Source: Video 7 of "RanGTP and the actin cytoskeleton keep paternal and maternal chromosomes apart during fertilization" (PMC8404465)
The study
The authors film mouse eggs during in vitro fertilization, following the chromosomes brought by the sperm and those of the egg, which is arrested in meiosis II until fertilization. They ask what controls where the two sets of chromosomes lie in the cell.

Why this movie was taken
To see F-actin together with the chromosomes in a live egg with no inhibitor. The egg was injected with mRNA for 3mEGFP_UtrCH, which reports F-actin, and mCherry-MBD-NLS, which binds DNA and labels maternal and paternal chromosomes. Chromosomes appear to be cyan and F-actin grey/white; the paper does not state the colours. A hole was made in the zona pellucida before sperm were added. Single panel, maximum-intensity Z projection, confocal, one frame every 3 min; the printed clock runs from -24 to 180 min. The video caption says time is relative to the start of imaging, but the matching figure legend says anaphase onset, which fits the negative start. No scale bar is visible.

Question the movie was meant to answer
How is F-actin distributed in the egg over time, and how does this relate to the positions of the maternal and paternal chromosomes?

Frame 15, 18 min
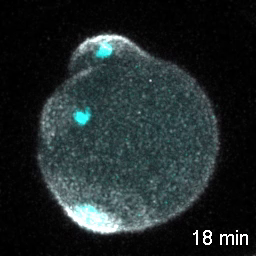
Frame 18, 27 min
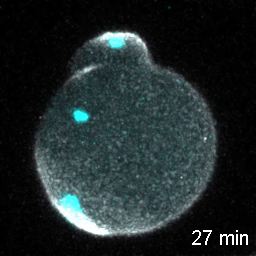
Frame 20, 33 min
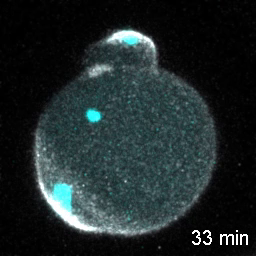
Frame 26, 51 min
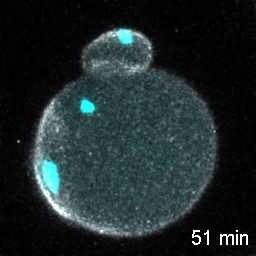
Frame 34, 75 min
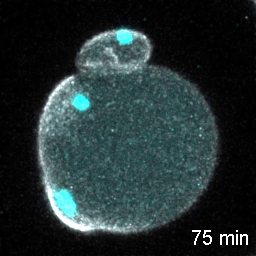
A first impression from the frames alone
The retained maternal set loses its actin cap, then gets one back without approaching the cortex. Frames: F-actin over the retained set is largely gone by 24 min. The cortex stays bare until about 42 min, then a patch appears at 51 min, spreads to the polar body's edge by 57 min and is dense by 75 min. The DNA stays about a sixth of the egg's diameter deep while this happens. Established: Ran-GTP from chromatin near the membrane promotes an Arp2/3-dependent cap. Inference: distance alone does not explain an off-then-on cap at constant depth. Either the cortex's or chromatin's competence changes with the cell cycle, or the cortex keeps a memory of the first cap. The patch appears just after the 45-48 min cortical pulse, which may act as a trigger. A turn of the egg could fake part of the change.

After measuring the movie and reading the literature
Actin cap vanishes, then returns over egg chromosomes
In one fertilized mouse egg (1 of 1 filmed with an actin label), the surface above the mother's retained chromosomes lost its actin layer and regained a stronger one about half an hour later; the new layer first shows on the side facing the sperm chromosomes, but rolling of the egg may account for part of that direction.

When a fertilized mouse egg finishes meiosis, one maternal chromosome set leaves in the polar body and one stays. Each begins under an actin cap. The first reader saw the retained set lose its cap and later regain one.

In the one egg filmed with an actin label, this is so. F-actin above the retained set falls from 134 at 3 min to 47 at 24 min, stays near 40 until 42 min, rises to 224 by 81 min and collapses at 117-120 min. Drift and repeated frames do not explain it.

Three details of the finding weaken. First, new actin does not begin at 51 min: an edge on the paternal side is visible by 24-27 min and reaches the maternal cortex by 51-57. Second, the cortical pulse at 45-48 min comes too late to start it. Third, constant depth is not established: projected depth shrinks from 43 to 30 px just before the patch, though one rigid 3D roll also fits and allows fixed depth. At matched projected depth the cortex is sometimes bare and sometimes strongly capped.

I first took the edge for sideways spread. Two checks went against that. The far side of the paternal actin domain and the paternal DNA shift the same way, leaving 0.7 deg/min of advance relative to that DNA, and the rim between is no brighter than ordinary cortex. A roll of about 36 deg reproduces the DNA positions during the advance. Sideways entry is therefore possible, not shown. What a roll does not explain is the threefold rise from 54 to 78 min, when the maternal and polar body positions are stable.

I favour a timed change in the ability to build a cap (inference, 40%), since the polar body and paternal actin also change then. Lateral entry is next (30%). No molecular test is available.

Loss of the cap over the internalized set is published in sperm-free activated oocytes, and linked there to distance. The return is visible in the source's Fig. 7A but not described in the text read; Fig. 8 and review page 11 add nothing on timing. What remains new is the off-then-on time course, in 1 egg. A late bulge like this egg's was seen over the retained set in 0 of 7 uninhibited eggs in movies without an actin label, so the strong form may be unusual. Single z-slices and sperm-free activated eggs filmed beyond 60 min would decide.

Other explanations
1. Lateral entry of actin from the paternal flank, then local amplification (30%). For: the edge moves relative to polar body, maternal and paternal DNA (-0.72 deg/min to the last), and arrives when the DNA sets are closest (61 deg, 57 min). Against: the whole paternal domain shifts the same way; the rim between is at background; a rigid roll fits the DNA.
2. DNA approach (15%). For: 43 to 30 px projected shallowing from 33 to 48 min. Against: 35 px at 27 min and 34 px at 42 min bare, 33-37 px at 75-111 min capped; the shallowing itself may be a roll.
3. Rotation or cap out of view for the whole off-on change (10%). For: a check. Against: a face-on cap is visible as a bright disc in frames 1-2, but the ring around the maternal DNA is 40-45 at 27-51 min, no brighter than cytoplasm (46-51); the main rise at 54-78 min occurs with stable landmarks. A cap on the far side, dimmed by depth, is not excluded.
4. Memory of the first cap, or the 45-48 min pulse as trigger (5% together): no positive evidence; the pulse comes after the edge starts moving.

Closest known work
Nearest: PMC8448345 (opened): live UtrCH/H2B in ethanol-activated mouse oocytes; the cap over the internalized chromatid set collapses as its distance to cortex grows. Same: the loss. Left as new: the return, later than the steps it describes, without a clear change of distance, in an egg with sperm; seen in 1 egg.
PMC8404465 (source, opened): images the return in Fig. 7A without describing it.
PMC3690527 (opened): Cdc42-GTP and N-WASP over both sets, later restricted to the polar body; loss only.
PMC2746308 (opened): sperm chromatin or DNA beads induce a cap and cone, so cap building by non-spindle chromatin after activation is known.
PMC7864974 (opened): cone flattening and actin nucleation behind the male pronucleus; no second maternal cap in the passages read.
PMC3179692 (opened): cap protrusion and furrowing in polar body extrusion; no second cap in the passages read.

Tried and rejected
My first reading, that rotation cannot produce the moving edge because the maternal-polar body angle is stable, was tested and withdrawn: a rigid roll fits, and the far edge of the paternal domain moves too. Rigid fits for 45-78 and 27-78 min were degenerate and are not used; far-edge slopes of the rim are noisy (r2 0.40-0.84). Circle-fit depth is unusable after 75 min (negative values), so nearest-outline depth was used. A 100-level edge search failed at the dim rim near the paternal DNA. First script returned nothing. Seven searches gave no direct match. V8 DMSO retained set lies 0.5-0.6 egg radius deep from 81 min, without a bulge.

